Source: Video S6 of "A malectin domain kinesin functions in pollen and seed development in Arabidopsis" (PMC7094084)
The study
The authors study MDKIN2, a plant kinesin (microtubule motor protein) of the kinesin-14 family with a malectin domain, using insertion mutants and fluorescent reporter lines in Arabidopsis thaliana.

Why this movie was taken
To follow MDKIN2 over time in living cells of developing petals, one of several tissues compared. The plants carry MDKIN2-GFP under its own promoter and HTR12-mCherry, a centromeric histone that marks centromeres; the line was probably made in the mdkin2-1 mutant background. No treatment is mentioned. Three panels show the same field: A, HTR12-mCherry (magenta); B, MDKIN2-GFP (green); C, both merged. Petals have some background autofluorescence. The text indicates epifluorescence for this tissue, but the microscope is not stated for this movie. The printed clock (h:min:s) runs from about 00:05:01 to 02:55:43; panel A reads about 2 s later. Scale bar 25 µm. The panel labels also dim in the last frame, so part of the final darkening may be an editing fade.

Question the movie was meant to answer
Where is MDKIN2 relative to the centromeres in petal cells, and does this change over time as cells divide?

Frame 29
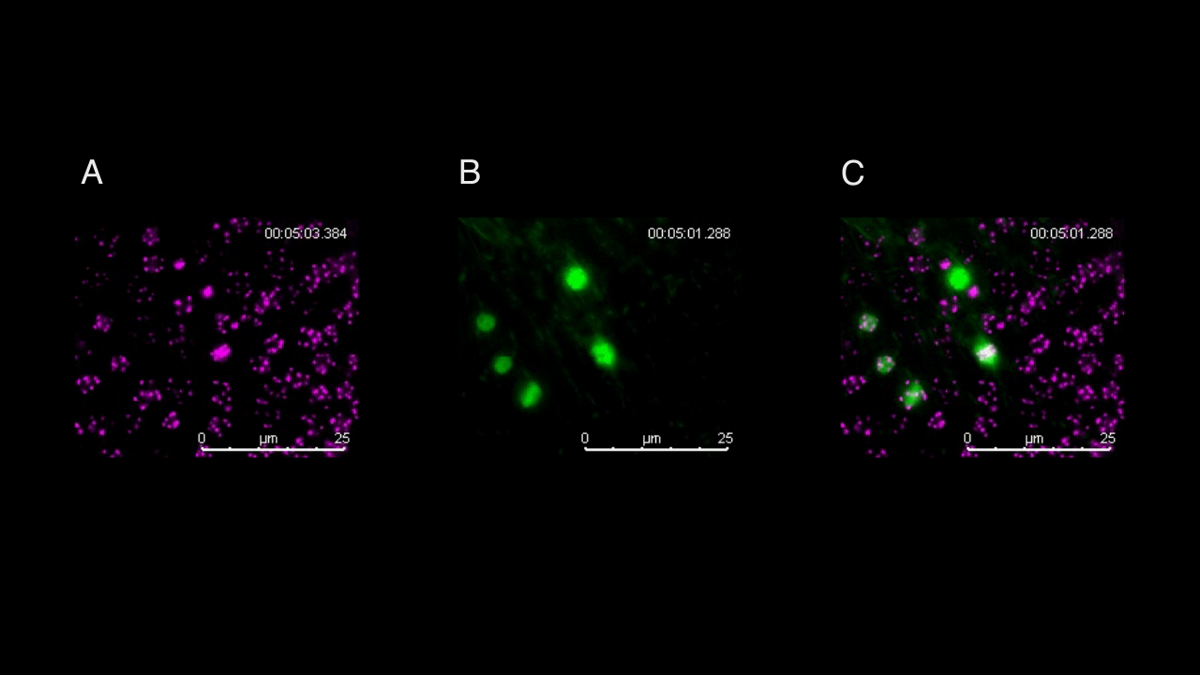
Developing petal cells divide asynchronously, so one field samples several cell-cycle stages at once. Each diploid Arabidopsis nucleus carries ten chromosomes, and HTR12, the centromeric histone H3, marks where kinetochores assemble and spindle microtubules attach. MDKIN2 is a kinesin-14, a family whose characterised members mostly walk toward microtubule minus ends and help organise spindles. With MDKIN2-GFP under its own promoter, the movie asks which cells contain the motor and where it sits relative to the centromeres as division proceeds.

Most nuclei here show scattered HTR12 dots typical of interphase and no detectable MDKIN2, so the protein is probably restricted to part of the cell cycle. In three cells at one side, moderate MDKIN2 signal coincides with nuclei whose centromeres are dispersed; the lowest is brightest and carries a band of extra signal across it. They may be preparing to divide, since MDKIN2 fills the nucleus in the study's preprophase cell (Video S2), but nuclei just re-formed after division could look similar. One cell is in metaphase: its centromeres form a compact plate, and MDKIN2 spreads over it and to both sides, as expected for a spindle. Another is in late anaphase or telophase, with two tight HTR12 clusters about 7 µm apart and bright MDKIN2 between them, where the spindle midzone or young phragmoplast lies. The motor thus seems to follow microtubule arrays rather than centromeres, although microtubules are unlabelled.

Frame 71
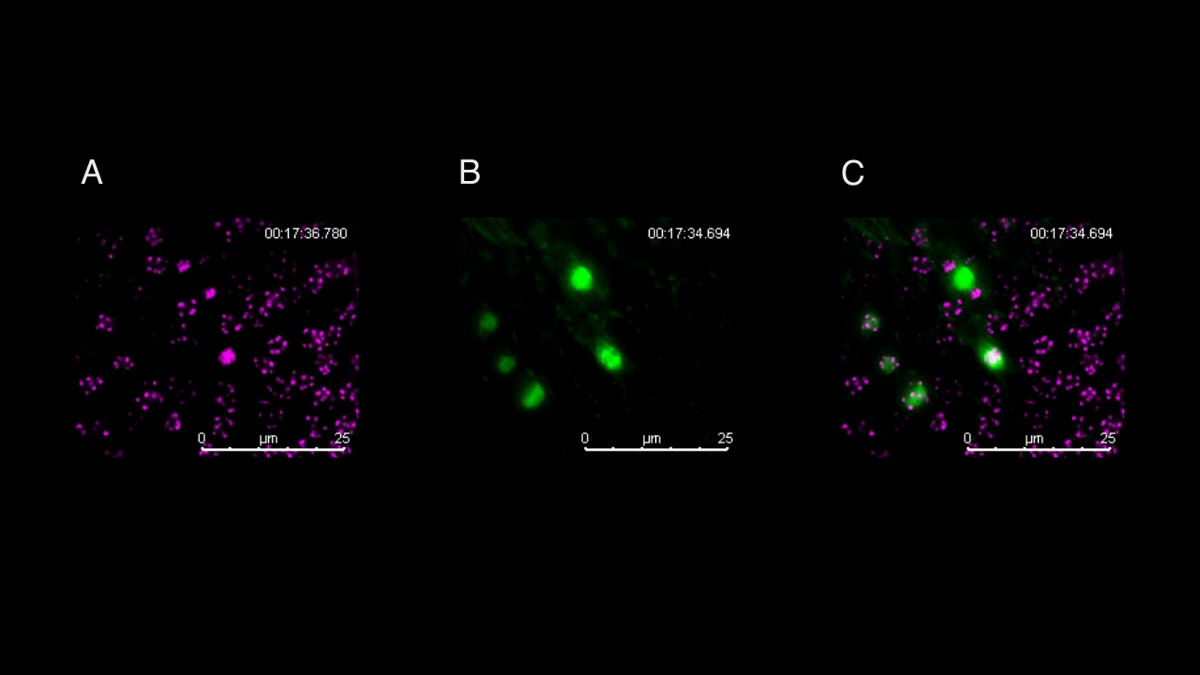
The dividing cells hold their stages over these 12 minutes, so the movie catches slow phases rather than transitions. The metaphase cell has not entered anaphase: its HTR12 mass becomes rounder but does not split, perhaps because the plate tilts or its centromeres are still being adjusted before separation. MDKIN2 stays on the surrounding body, elongated across the original plate as a spindle would be, and looks mottled rather than concentrated at centromeres.

In the other dividing cell, the two HTR12 clusters remain about 7 µm apart with compact MDKIN2 between them. Anaphase separation should take only minutes, so this cell was probably already in telophase, with MDKIN2 on a phragmoplast that has not visibly widened.

Among the three weaker cells, the lowest keeps its MDKIN2 band, nearly 4 µm long and within about 10° of the plane in which both neighbours divide. A preprophase band marking the future division site would fit that orientation, but in the study's tubulin-labelled preprophase cell (Video S1) MDKIN2 fills the nucleus without visibly rising along the band, so an uneven nuclear pool is as likely. The other two lose about a fifth of their signal between 10 and 18 minutes, almost in step, through protein loss or bleaching.

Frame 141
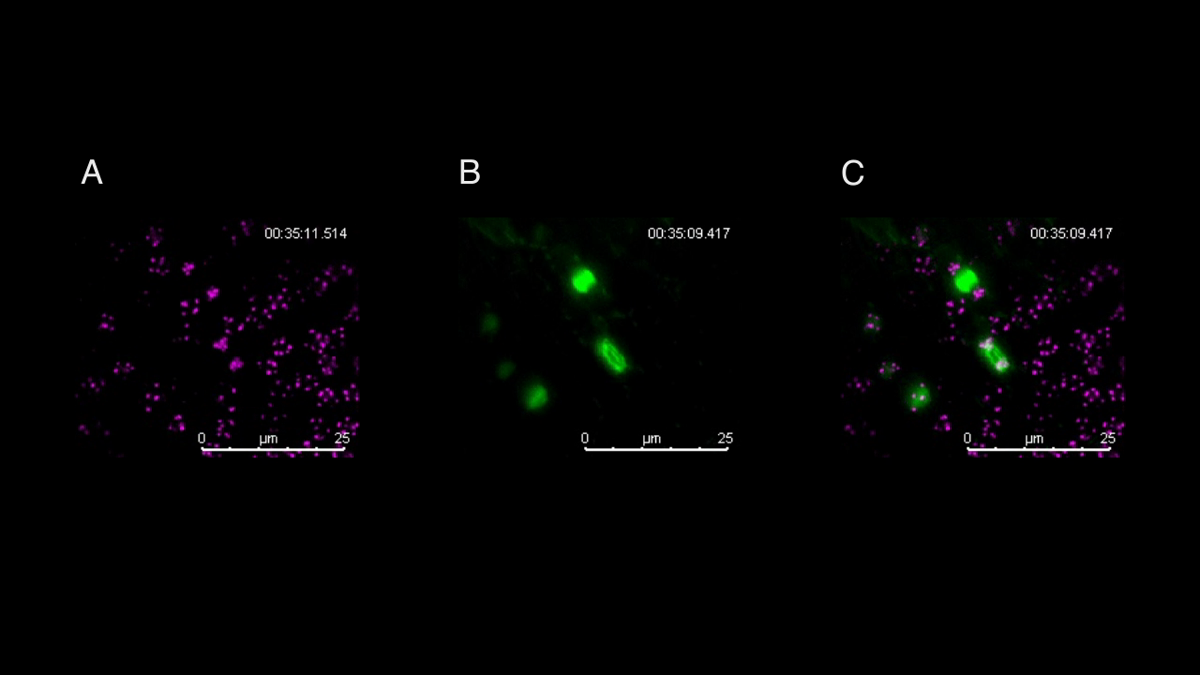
The metaphase cell now goes through anaphase, releasing its sister chromatids after at least 22 minutes at the plate. HTR12 is still one mass at about 27.5 minutes, begins to resolve into two groups by 30, and forms two clusters about 4.5 µm apart by 35. This fits a long metaphase wait, probably for spindle-checkpoint satisfaction, followed by rapid separation once cohesin is cut. MDKIN2 reorganises with it, from a mottled body over the chromosomes into lengthwise streaks linking and flanking the clusters. The motor probably stays on interzonal and peripheral spindle microtubules while the centromeres leave for the poles, so it is not a centromere marker.

In the telophase cell, the HTR12 clusters loosen into separate dots, suggesting chromatin decondensation as daughter nuclei re-form. MDKIN2 stays between them, but from about 30 minutes its body is notched at the edge facing one daughter, and by 35 it is nicked on both, the first sign that the midzone array is opening.

The lowest weak cell keeps its band in the same orientation and about 70% of its 10-minute signal. Its two neighbours fall to about a third, although their HTR12 fades only as fast as the field's, so they are probably losing MDKIN2 itself rather than only bleaching.

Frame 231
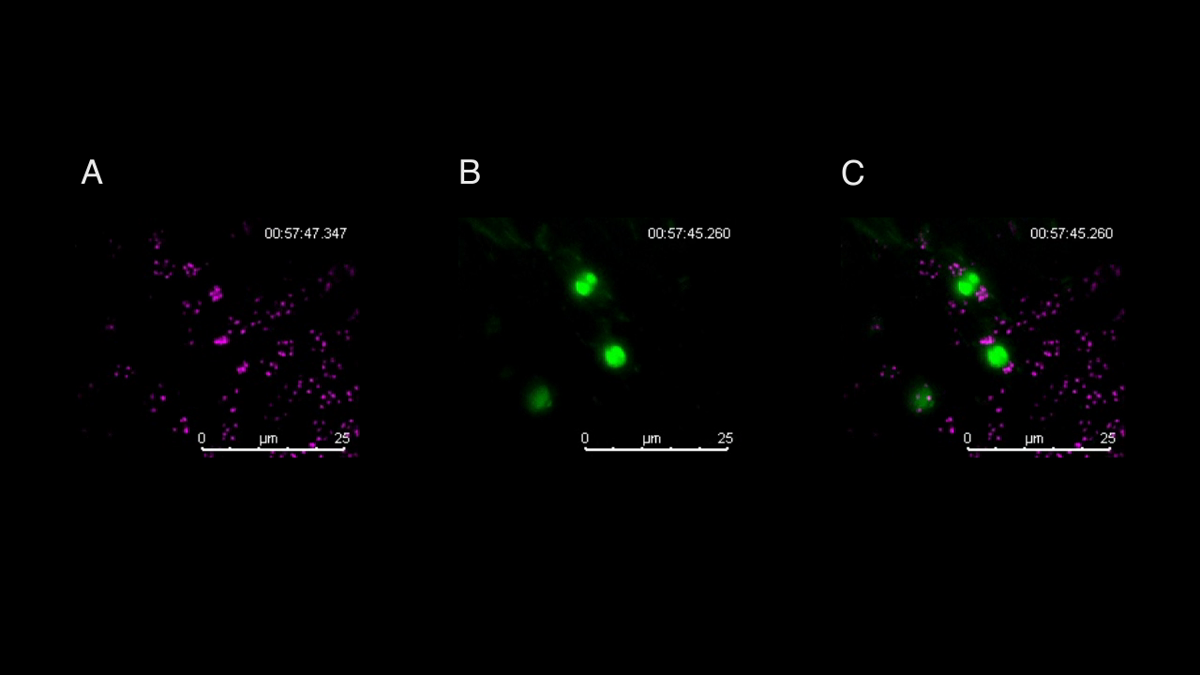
The cell that was in anaphase now enters cytokinesis, and MDKIN2 leaves the spindle poles for the zone between the daughter chromosome sets. Streaks still reach the HTR12 clusters at about 37.5 minutes, but by 42.5 MDKIN2 is a compact body and the clusters are clear of it, about 6 µm apart. They then barely separate further, while the body widens across the division axis from about 2.8 to 3.4 µm. This is probably the interzonal array rebuilding as a phragmoplast, which guides vesicles to the new cell plate.

The older telophase cell goes further: by about 40 to 43 minutes its notched MDKIN2 body is two unequal lobes, lined up across the division axis, and the gap deepens to 58. An expanding phragmoplast loses microtubules at its centre while its rim grows outward, so a ring seen edge-on would look like this. That strengthens the phragmoplast reading, though microtubules are unlabelled. Its HTR12 dots spread apart as nuclei re-form.

The lowest weak cell keeps its band until about 43 minutes, then the signal rounds up without division. Its neighbours fall to about a tenth of their starting MDKIN2, faster than bleaching of HTR12 explains. They lie about 8 µm apart, match in brightness and fade in step, so they may be new sister nuclei clearing the motor, as daughter nuclei do in the study's seed-coat movie (Video S5).

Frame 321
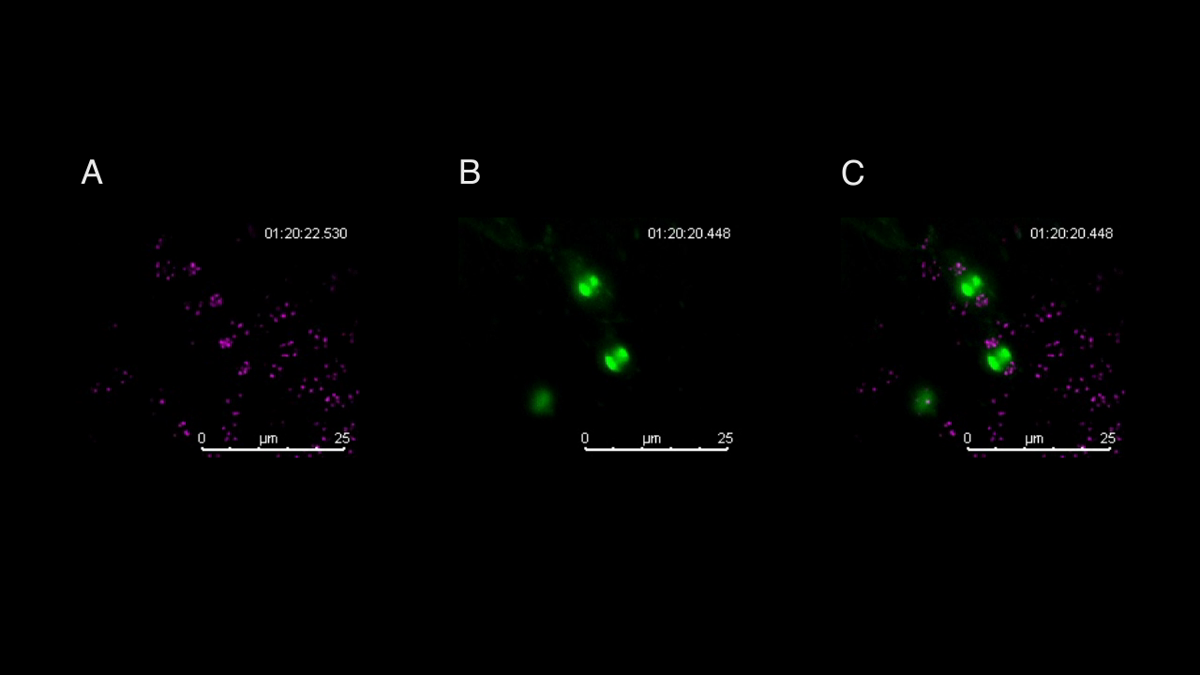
The younger dividing cell now repeats the older one's sequence. Its compact MDKIN2 body begins to notch at about 63 to 65 minutes and by 80 minutes is two lobes separated by a dim gap, lying side by side across the division axis. Over the same time the body widens across that axis from about 3.4 to 4 µm and thins along it from about 3.6 to 2.9 µm. Widening with hollowing, some 35 to 50 minutes after anaphase, strengthens the reading of a phragmoplast whose rim grows outward while its centre disassembles as the cell plate forms. A ring seen edge-on would give two lobes, but neither microtubules nor plate are labelled.

In the older cell, the lobes become more distinct but stay about 2 µm apart, so outward growth is slow or stalled. In both cells, daughter HTR12 clusters open into rosettes of separate dots, as expected if re-forming nuclei place centromeres near their periphery. MDKIN2 remains between these nuclei, not on the centromeres.

The lowest weak cell still holds about half of its early MDKIN2, now nearly round, without entering mitosis.

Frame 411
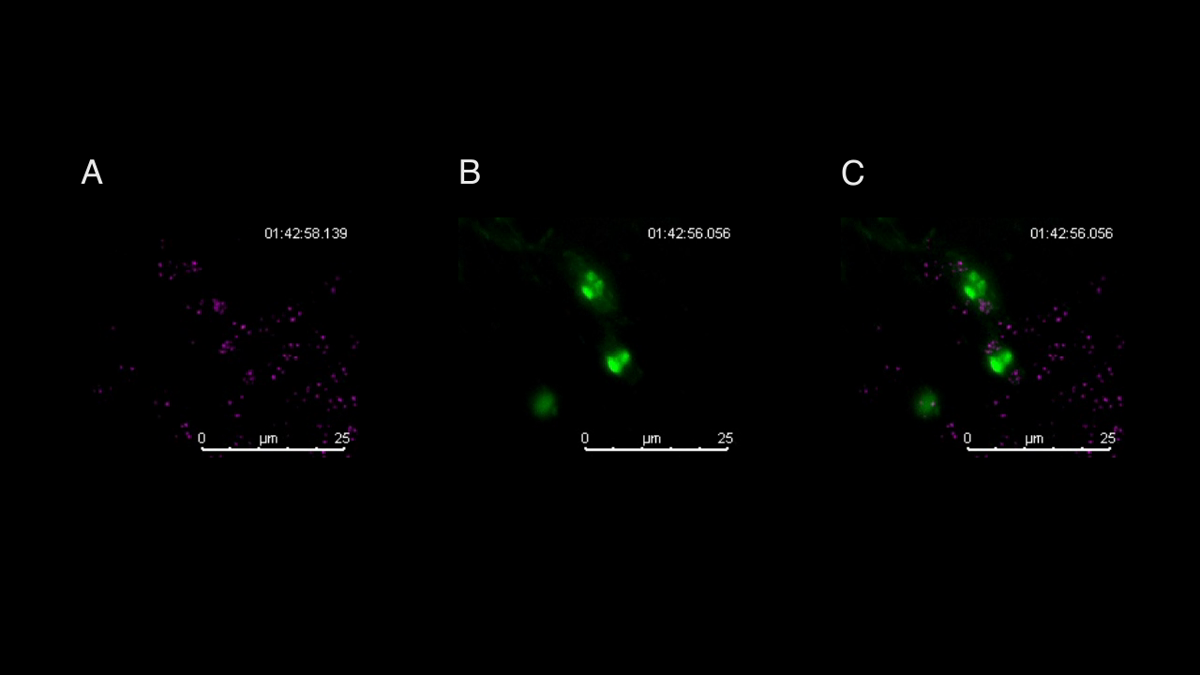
The older dividing cell now begins to dismantle its MDKIN2-bearing array, while the younger one still holds its own. In the older cell, one lobe dims and mottles from about 90 minutes while its partner stays bright, and by 103 minutes the pair has become several uneven, weaker patches. A faint haze reaches past the daughter nuclei, so some MDKIN2 is probably released into the cytoplasm as phragmoplast microtubules depolymerise late in cytokinesis. Bleaching alone would not break up the pattern, nor explain why the younger cell remains brighter. A tilted, fragmenting ring is also possible, and cell-plate completion is not visible.

The younger cell keeps two lobes, now slightly uneven. Its HTR12 clusters loosen and move from about 5.5 to 7 µm apart, probably as the daughter nuclei expand and reposition. MDKIN2 still lies between the daughter nuclei, off their centromeres.

The lowest weak cell still holds diffuse MDKIN2 without dividing.

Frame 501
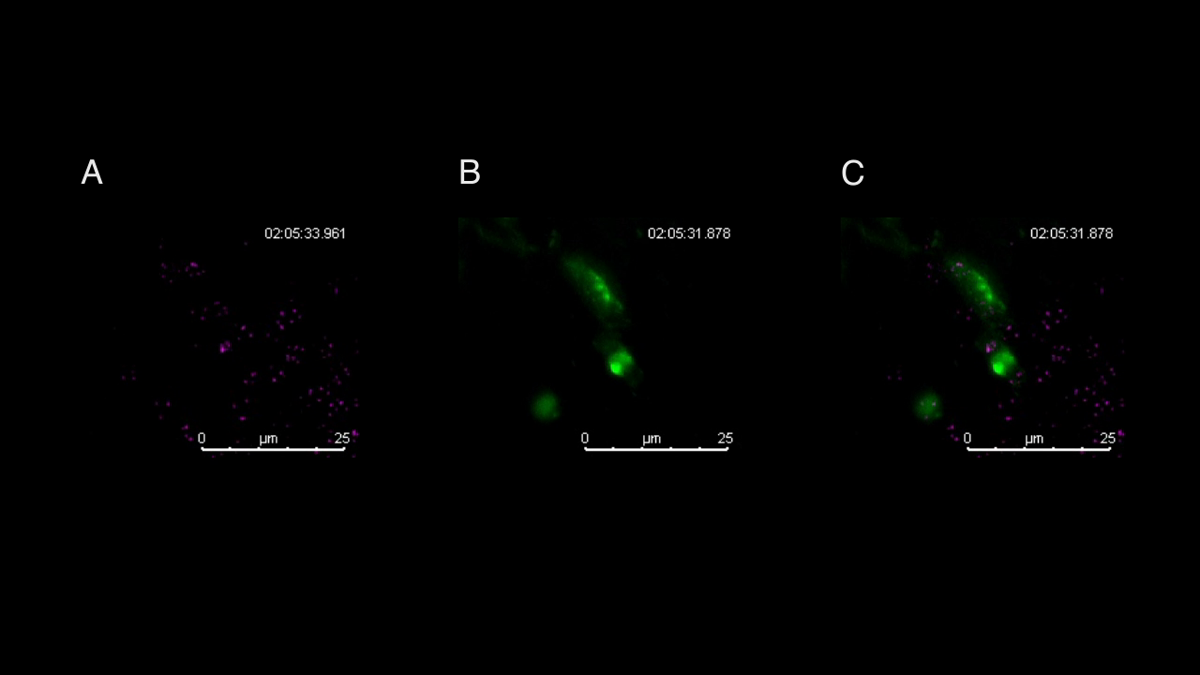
The older dividing cell now loses its compact midzone array, and its MDKIN2 redistributes along the cell. The patches separate by about 110 minutes, and a haze grows past both daughter HTR12 groups. By 118 minutes MDKIN2 outlines a long oval running along the division axis, and by 125 it is mostly a row of puncta, about 9 µm long, along one side. Late phragmoplast breakdown probably frees the motor into the cytoplasm and onto other sites, perhaps cortical microtubules re-forming as the daughters return to interphase; small vacuoles excluding cytoplasm could also shape the outline. A phragmoplast ring simply expanding would spread across the axis, so this pattern favours dismantling.

The younger cell starts the same decline: one lobe fades and blurs while its partner stays bright, as the older cell's did from about 90 minutes. HTR12 dims in several nuclei, so bleaching or focus drift probably contributes.

The lowest weak cell stays diffuse and undivided.

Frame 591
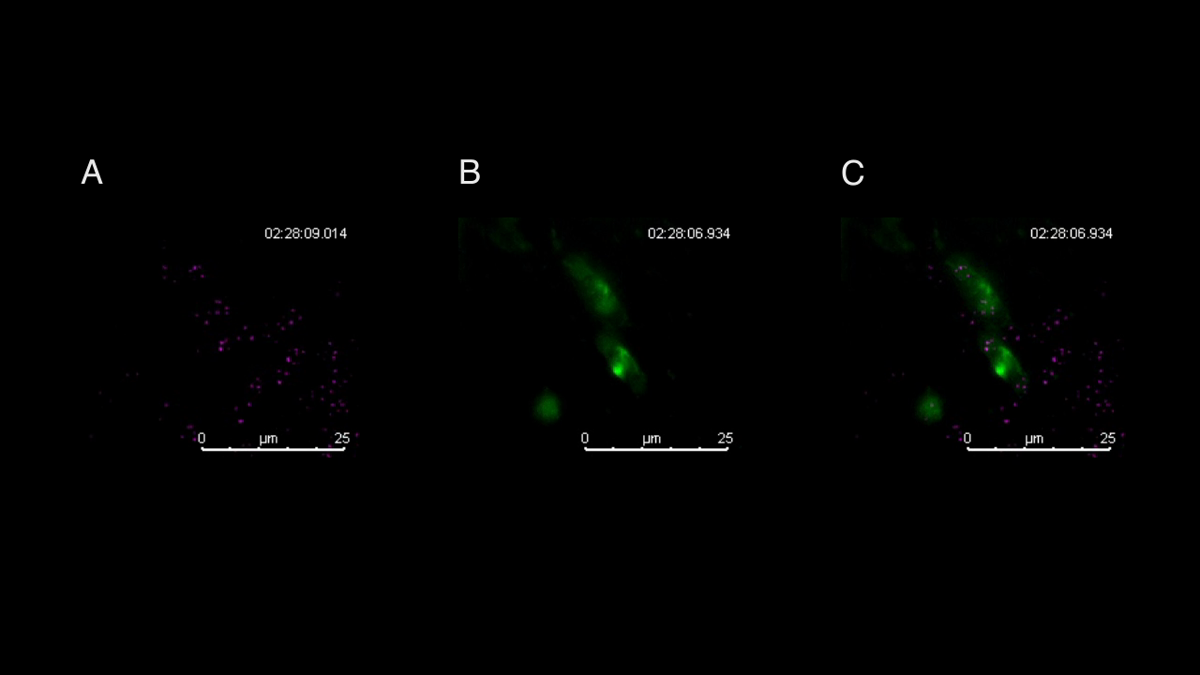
The older dividing cell finishes dismantling its MDKIN2 array, and the younger one follows. In the older cell, the row of puncta lasts only minutes: it becomes a mesh by 128 minutes, a compact loop by 131 to 136 and a longer, fainter loop at 143, then blurs into weak, mottled haze by 146. Such quick turnover argues against my suggestion of a settled cortical array. MDKIN2 was more likely on short-lived phragmoplast remnants or cytoplasmic strands squeezed between vacuoles before dispersing or being degraded, with bleaching adding to the loss.

In the younger cell, one lobe stays bright but shrinks while its partner thins into faint streaks, and haze spreads along the division axis to both daughter HTR12 groups. Those groups move from about 7 to 9 µm apart, as daughter nuclei probably reposition. The uneven loss suggests one side of the phragmoplast persists longer, perhaps where the cell plate has yet to reach the wall.

The lowest cell remains diffuse and undivided.

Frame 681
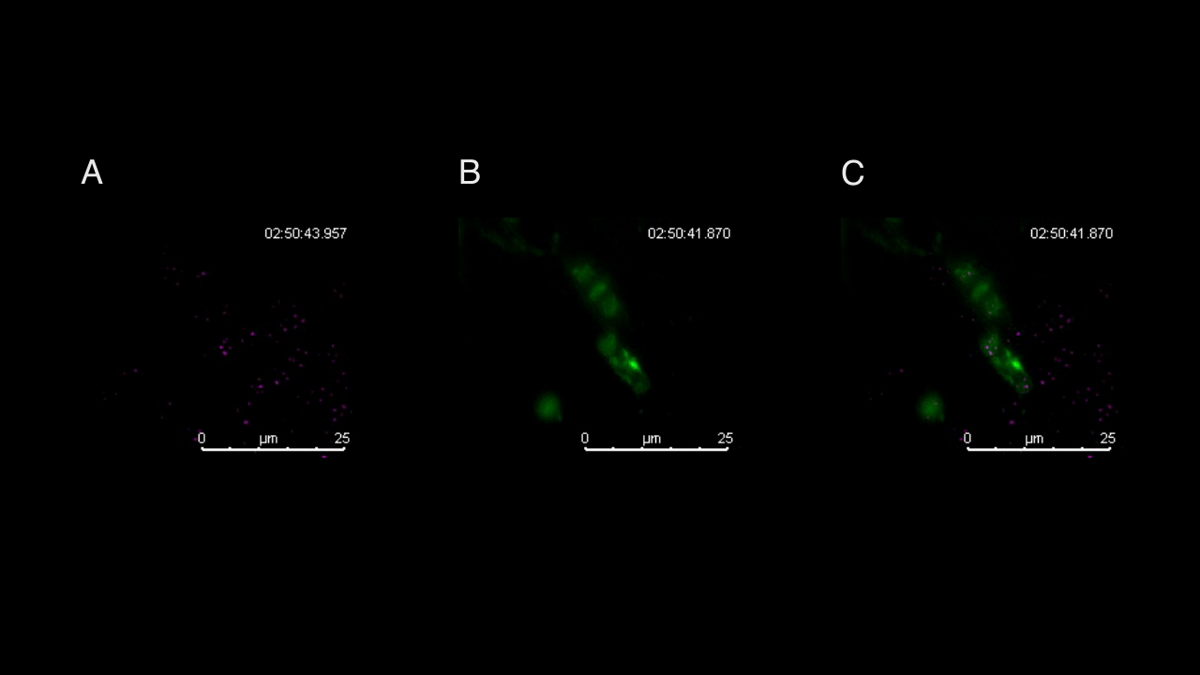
The younger dividing cell now breaks down its MDKIN2 array much as the older one did about 35 to 40 minutes earlier. By 158 minutes its bright lobe stretches into a streak along one flank. By 163 the signal is a coarse mesh between the daughter nuclei, and from about 166 the brightest focus is on the opposite flank. This switch weakens my idea that one side of the phragmoplast simply persists; the motor probably shifts among short-lived microtubule remnants or cytoplasmic strands. Its HTR12 groups stay about 9 µm apart.

In the older cell, the haze briefly forms a bright central streak at about 158 to 161 minutes, then resolves into three soft patches: one around each daughter's HTR12 dots and a bar between them. By 166 to 171 the bar lies almost perpendicular to the division axis, where the new cell plate should be, so some motor may gather there late in cytokinesis. MDKIN2 probably also gathers in or around the new nuclei, as it clearly does after cytokinesis in the study's seed-coat cells (Video S5), while vacuoles exclude it elsewhere. It remains diffuse, not concentrated on centromeres. HTR12 dims across the field, consistent with bleaching.

